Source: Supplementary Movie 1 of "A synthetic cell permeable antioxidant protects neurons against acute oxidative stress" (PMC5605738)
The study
The authors expose SH-SY5Y human neuroblastoma cells to the organic peroxide tert-butyl hydroperoxide (tBHP), which generates peroxyl radicals, and compare Proxison with other antioxidants in cell-free, cell culture and zebrafish embryo tests.

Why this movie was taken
It is the tBHP-only condition, 400 µM with no antioxidant, to be compared with a companion movie in which 1 µM Proxison is also present. The text says an independent clone of SH-SY5Y cells was used for these movies. It is a single field of live cells in culture, filmed with the Cell-IQ system. The image is greyscale and looks like phase contrast; there is no fluorescent marker, so only cell shape, position and brightness can be read. The recording covers 5 h of treatment. The frame interval is not stated, and the two frames seen show no clock, scale bar or label.

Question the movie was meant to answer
What, if anything, changes in the appearance of the cells over 5 h in tBHP without antioxidant, and when?

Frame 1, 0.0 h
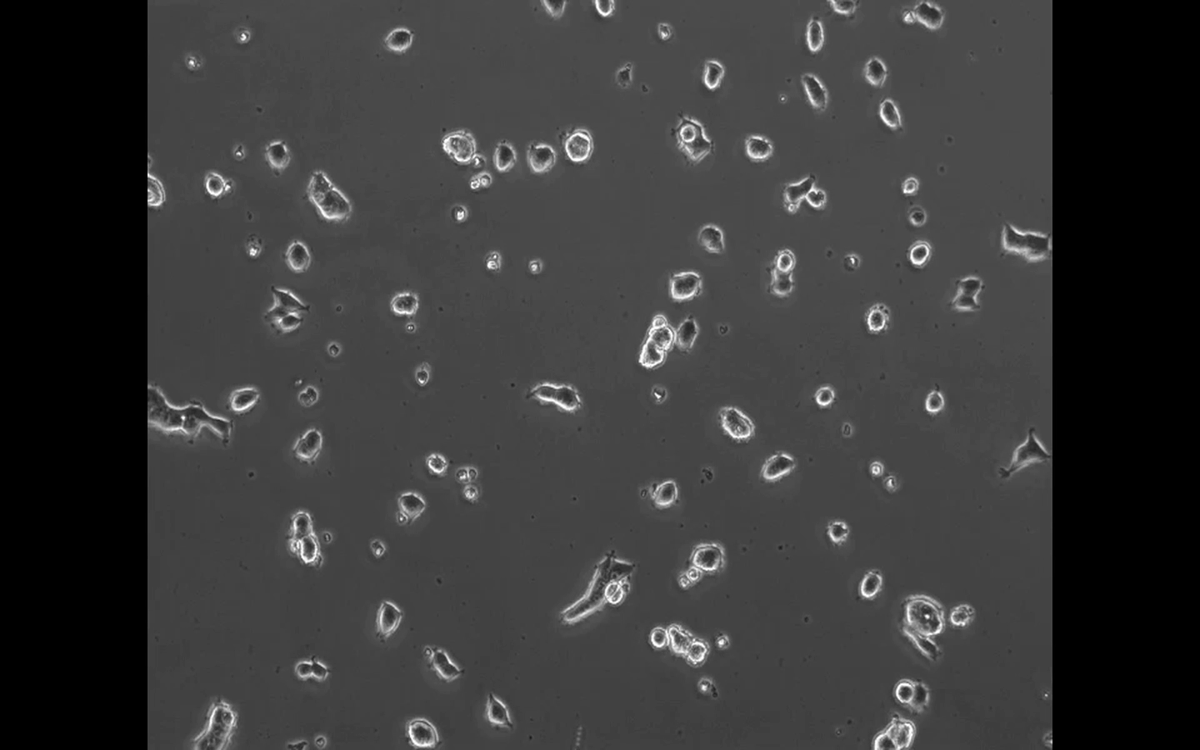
SH-SY5Y neuroblastoma cells are dividing, neuron-like tumour cells that hold themselves flat through integrin adhesions and a tensioned actin cortex, and in culture can extend short processes. tBHP crosses their membranes readily. Glutathione peroxidases can reduce it at the cost of glutathione and NADPH, while iron-dependent breakdown yields radicals that attack membrane lipids, proteins and mitochondria. The experiment asks what happens when 400 µM peroxide challenges that defence without added antioxidant; visible signs could include retraction, blebbing, swelling or loss of the refractile edge.

At the start, the population is sparse and mixed, with cells alone or in small clusters. A minority are spread, including angular cells with pointed corners and an elongated one carrying rounder cells, so their adhesions and cytoskeleton are still holding. Most are compact and oval with a bright phase halo, meaning they stand tall and adhere over little area. That could reflect recent plating, the clone's habit, or, for some, division or early stress; one frame cannot decide. Small, bright, round bodies are also scattered about, probably dead cells or fragments, and a few cells have knobbly margins. Some damage may therefore predate the peroxide, so its effect must be judged by change in individual cells.

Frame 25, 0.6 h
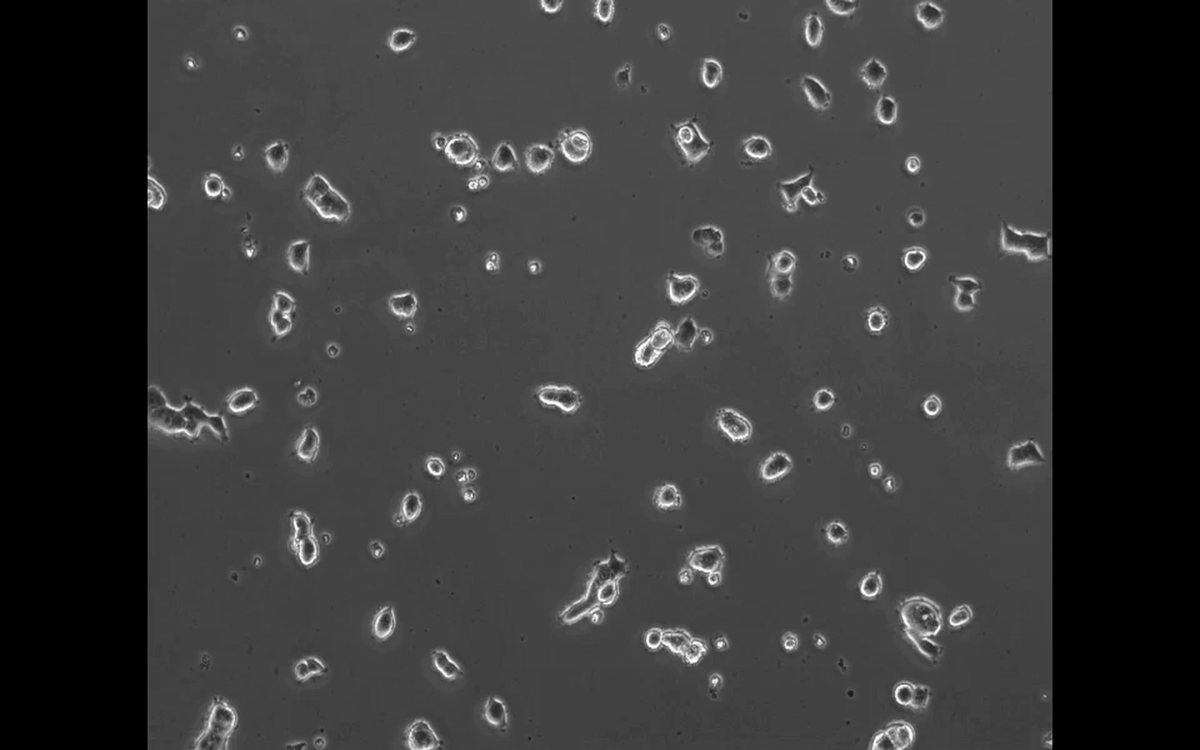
Most cells are still remodelling their adhesions and cortex in both directions, with no population-wide collapse. The tripolar cell at the field's edge has pulled in its long points and become a compact block, an angular pair has drawn into two ovals, and a small cell has lost its thin process. Retraction like this needs adhesion release and actomyosin contraction. Peroxide could promote both, but motile neuroblastoma cells also do it unprovoked. Other cells moved the opposite way: several ovals became angular, and one extended a sharper point, so actin assembly and substrate grip persist.

One cell has already gone further. A dull oval above the central group, low in contrast from the start, has put out dark, smooth lobes, so its membrane has lifted off the cortex and water is probably entering. It may have been damaged before the peroxide. By contrast, one compact cell has become round and knobbly while another lost its knobbly outline, so surface roughness alone does not yet mark dying cells.

All this happened by 0.3 h. The outlines then look identical, more likely a repeated image than arrested cells. Early antioxidant buffering is plausible but invisible here.

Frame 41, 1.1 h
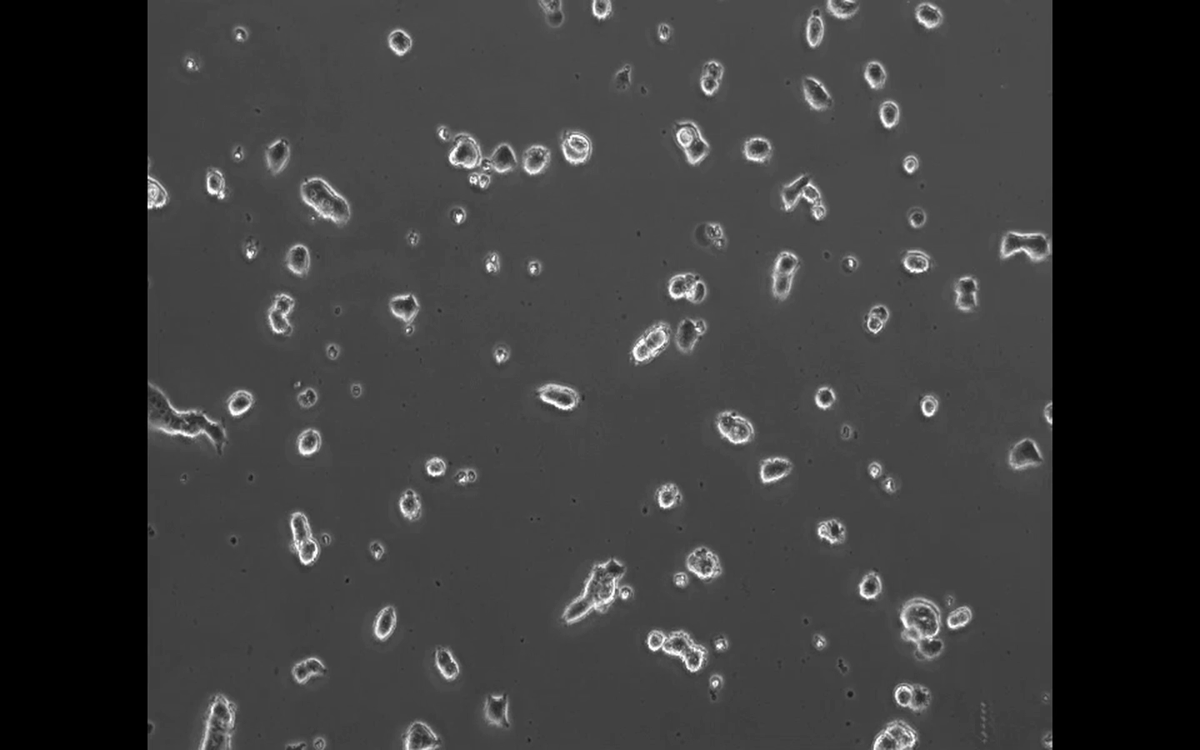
A few cells are now losing control of their surface, while most of the population keeps its shape. A compact cell in the lower part of the field becomes lobed by 0.7 h and is still knobbly at 1.1 h. By then its larger neighbour, smooth-edged at 0.7 h, has broken into a cluster of rounded lobes, and a spindle-shaped cell lying against the largest round cell has collapsed into smooth lobes. These look like blebs, where cytoplasmic pressure lifts membrane from a weakened or overcontracting cortex. Oxidised actin and membrane proteins, calcium entry or ROCK-driven contraction could all cause this. It probably marks early injury, but blebbing can be reversible and does not separate apoptosis from other death.

The cell that ballooned first shows how fast failure can run: its balloon is larger and darker at 0.7 h, then pales by 1.1 h beside bright granules, suggesting leakage or lysis. Swelling and loss of contents can therefore finish in one cell before blebbing is common in the others.

Several ovals have become two-lobed, which could equally be division. Angular cells persist, and one near the lower edge has sharpened its corners, so adhesion and tension still hold there. Cells seem to differ in antioxidant reserve or prior damage, though without an untreated control peroxide cannot be assigned as the cause.

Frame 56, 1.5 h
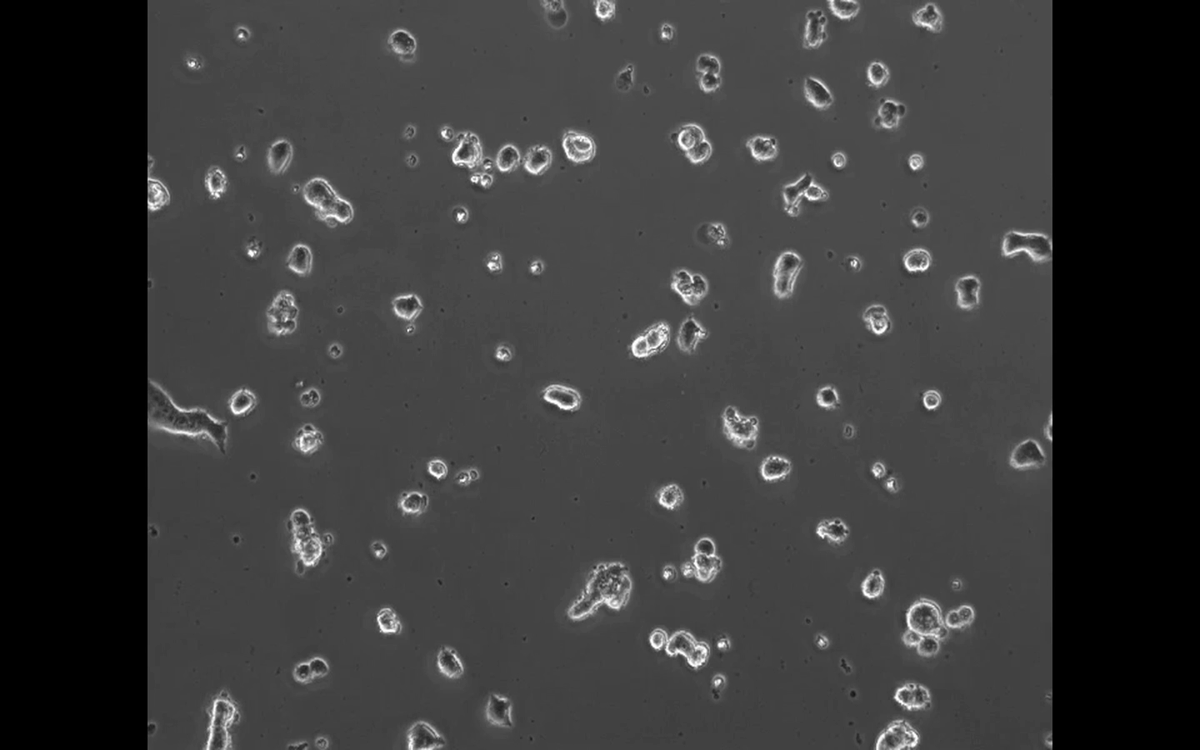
Blebbing has spread from a few cells to a substantial minority, so cortical failure now looks like a population response, though not a synchronous one. Smooth ovals in the upper right and centre have become lobed clusters, and an elongated cell near the lower left has shortened into a compact, roughened body. The spread cluster in the lower centre has also drawn in, with a coarse, knobbly surface. Contraction plus membrane detachment fits actomyosin overactivity on a weakened cortex, probably driven by thiol oxidation, calcium entry or ATP loss as glutathione runs down.

The large blebbing cell noted earlier now carries fewer, bigger lobes, so its blebs are still remodelling, without recovery. The pale disc is unchanged, as expected of a dead cell.

Some two-lobed cells have lost their waist, which weakens division as the explanation for them. Angular and elongated cells still hold their shape. Because outlines look identical until 1.3 h and then jump, probably through repeated images, the onset cannot be timed more finely.

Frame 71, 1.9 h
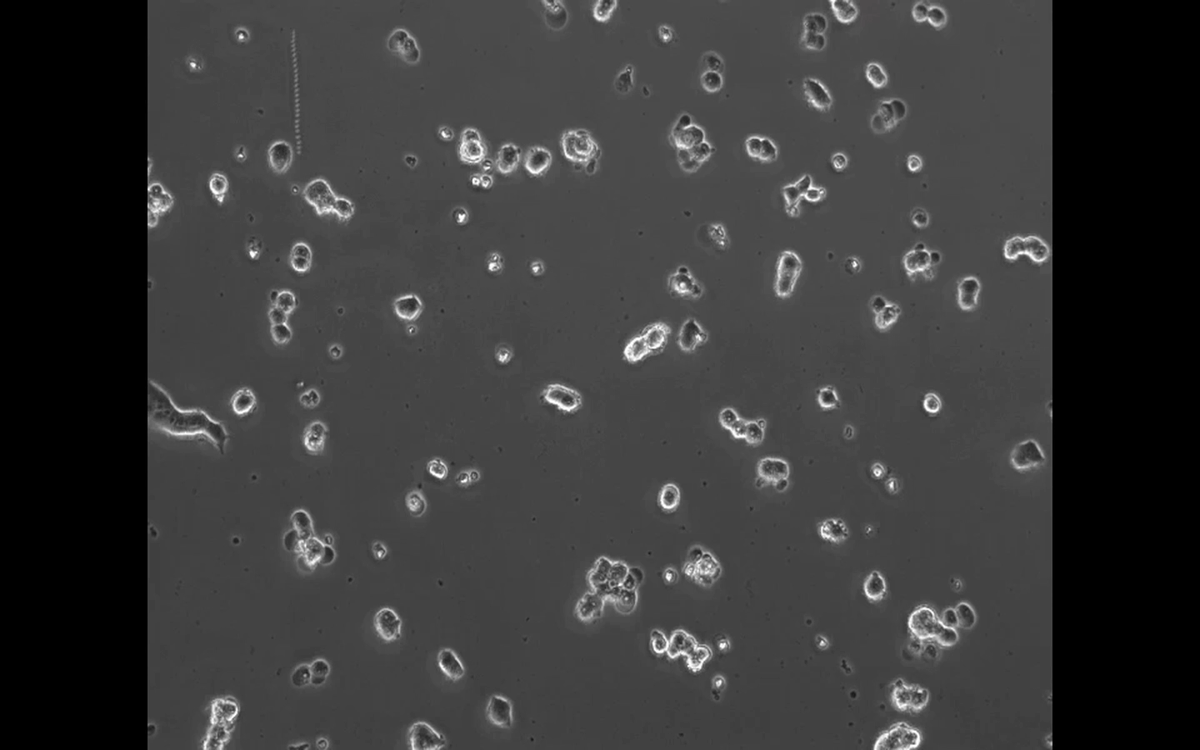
Injury is moving from fine surface blebbing toward swelling in many cells, with large, smooth lobes replacing small knobs. The lower-centre cluster has become a group of rounded lobes with pale balloons at its edge. Similar balloons now flank the large blebbing cell and the lower-left cluster, and a smooth oval near the centre has put out two. Their low contrast suggests dilute cytoplasm, so water is probably entering as oxidised membranes leak and ATP-driven ion pumps fail. Actomyosin would normally pull blebs back in; these may be too large or energy-starved for that. This leans toward oncotic injury, but late apoptosis can look similar.

Damage is not one-way: a knobbly cell in the lower centre is now smooth, so its cortex may have recovered. Meanwhile the long, waisted cell at the right edge has rounded into lobes, while the spread cell at the opposite edge keeps its points and grip. The changes appear together at 1.9 h after repeated-looking images, so their speed is unknown.

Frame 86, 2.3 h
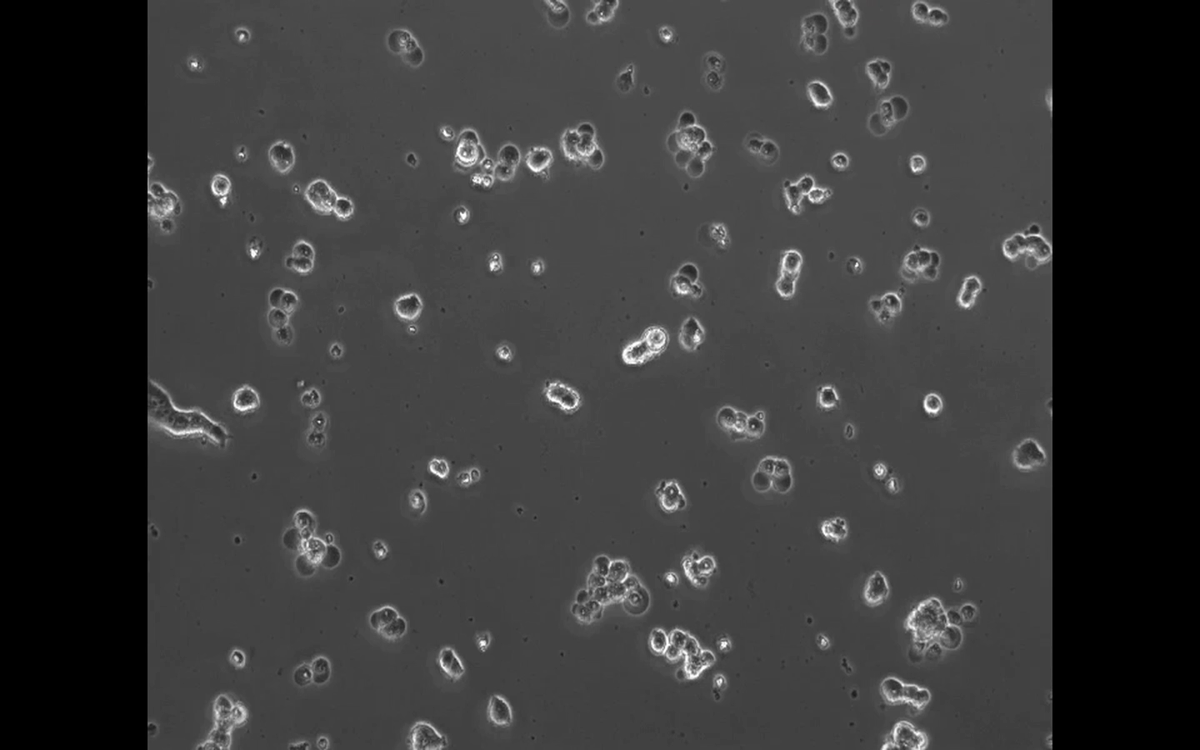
Swelling is deepening, and some cells appear to be losing their contents, which fits failing volume control. The small balloons under one centre-right cell have grown into two lobes as large as its body, and the neighbouring trio has become broad, pale lobes with little halo. Sodium and water entry through leaky membranes, with too little ATP for the pumps, is the likely cause. Two pairs near the top have faded from refractile to low-contrast discs, probably having lost cytoplasm. That strengthens the case for oncotic or secondary lysis, though only a dye-exclusion test would prove rupture.

Other cells are just entering injury: a smooth central oval is now knobbly, and one in the lower left has become three-lobed. The largest round cell, at lower right, has roughened for the first time, well after the spindle-shaped cell against it collapsed, so contact does not make neighbours fail together. The spread cell at the left edge has blunted its points and roughened its margin, so even a well-anchored cell is starting to retract.

The sequence is not strictly blebs then balloons: the cell that blebbed early in the lower centre has gone from granular to a few smooth lobes, while a knobbly oval in the upper right has smoothed.

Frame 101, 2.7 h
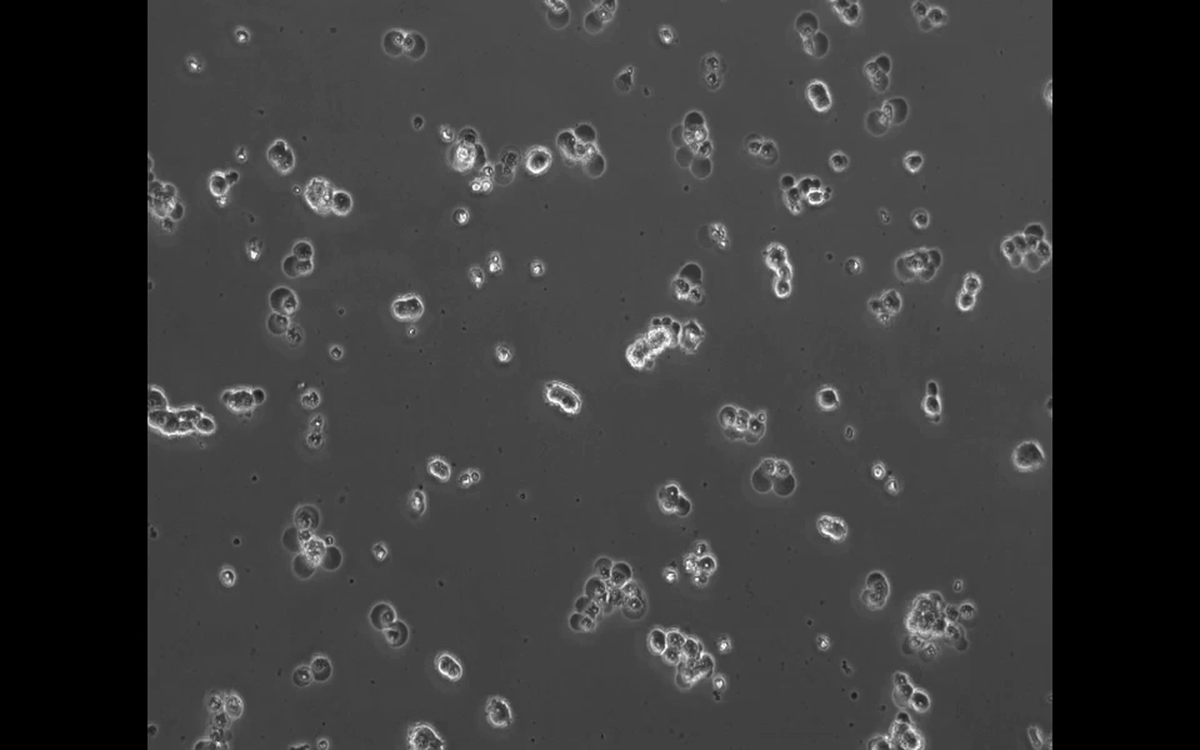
The long spread cell at the left edge is now giving way, although other well-spread cells failed much earlier, so anchorage alone does not set when a cell fails. It has pulled in its long arm and become a short row of lobes, as expected when focal adhesions release while the cortex contracts and detaches. Its rounded neighbour has elongated and put out a dark balloon, and a smooth round cell at centre-right has done the same. The large central pair has roughened, with small balloons between it and the next cell.

In cells injured earlier, lobes are becoming fewer and larger: three-lobed cells in the lower left and upper right now show two or three broad balloons. Blebs probably fuse or inflate as water enters and too little cortex remains to divide them. One pair in the upper left has collapsed from refractile lobes to a faint granular remnant, probably through lysis.

A knobbly cell at lower right has smoothed, so some cortical repair may persist. Outlines again change together, at 2.7 h, so the order is unresolved.

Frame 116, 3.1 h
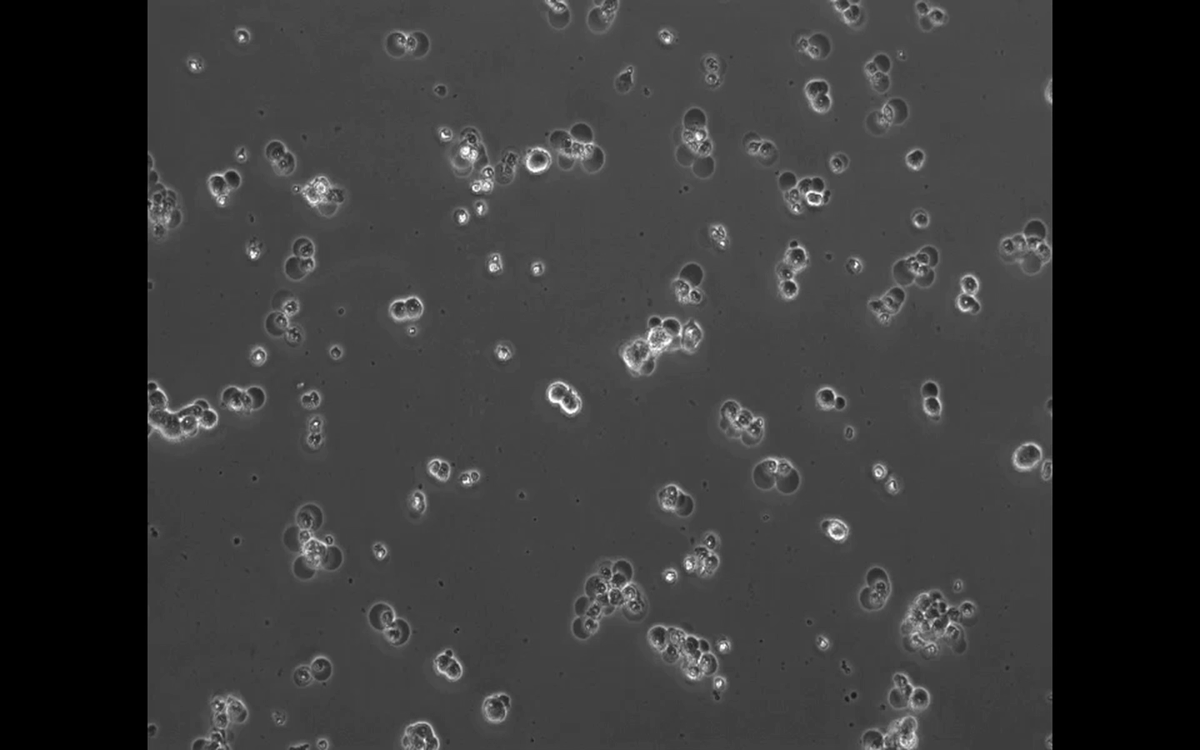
Injury is progressing from fine blebbing to a few broad lobes in cells that had stayed compact, while some balloons already formed are failing. The long, waisted cell right of centre has split into separate rounded lobes with a balloon at its tip and lost most of its bright halo. The rough oval near the centre is now two smooth lobes, and several other ovals have done the same. Probably blebs merge or inflate as the cortex loses its grip on the membrane and water enters. Smoothing can therefore be a step in injury, so my earlier reading of it as cortical repair is weaker.

In the upper left, one cell's smooth balloon has given way to faint lobes around a granular body, and the upper balloon of a nearby pair has faded, which suggests leakage or rupture. Balloon growth depends on how recently a cell failed: the two lobes under the centre-right cell have barely grown, perhaps because their ion gradients have run down, while the neighbour of the left-edge cell has inflated two large balloons since 2.7 h. A few cells still resist: a round refractile cell and the angular cell in the central group keep their outlines.

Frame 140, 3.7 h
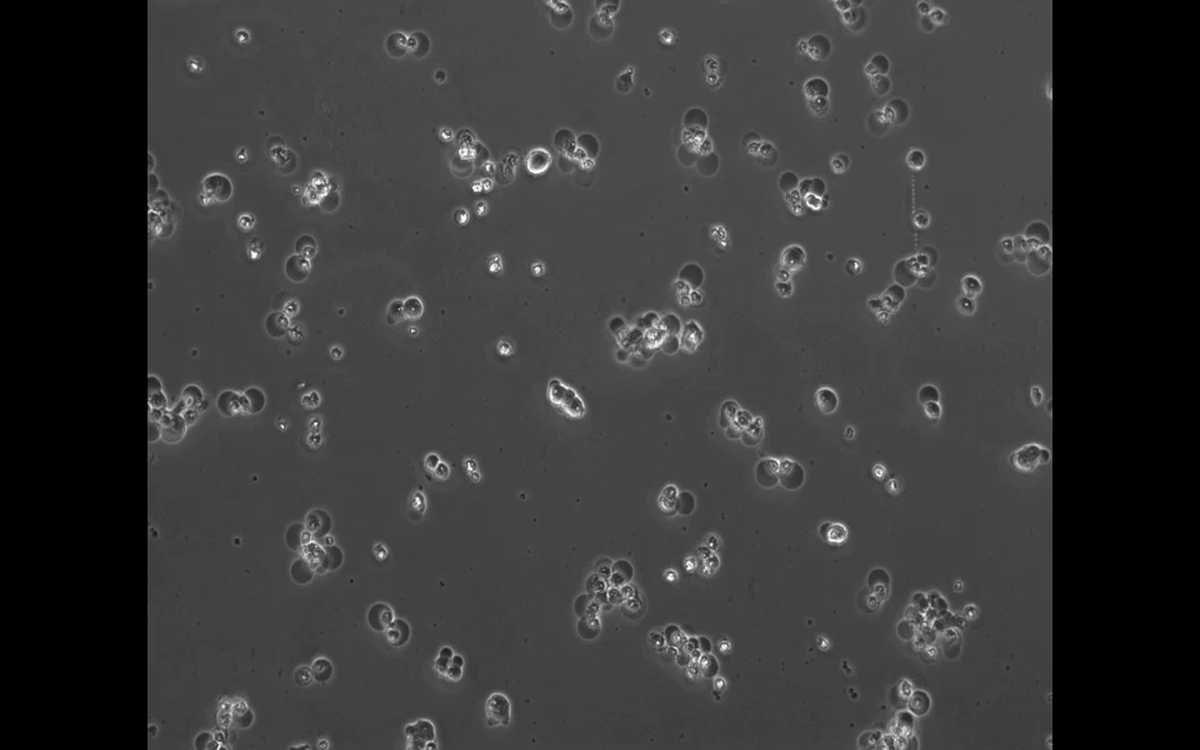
Volume control is now failing in the larger, better-anchored groups, so little of the population still looks intact. The lobed row that replaced the spread cell at the left edge has swollen into separate pale balloons around granular remnants and lost most of its bright halo. The big rough cell of the central group has likewise broken into a ring of lobes. This probably reflects water entering through oxidised membranes where the cortex has detached. In the upper left, two lobes have given way to one broad balloon with a granular body at its edge, consistent with merging or with one inflating as the other emptied.

An oval right of centre, which carried a small separate balloon at 3.1 h, is now a single smooth, lopsided swelling with granular material to one side. The balloon has probably widened its neck and merged with the body; resorption is less likely because no compact body has re-formed. The refractile two-lobed central cell has become elongated and knobbly. The cell near the right edge that drew in its three points at 0.3 h has only now roughened and blebbed, so early retraction did not commit it to early failure. A bright round cell and the angular cell beside the central group still hold. These changes appear together by 3.5 h, then outlines stay the same, so speed remains unresolved.

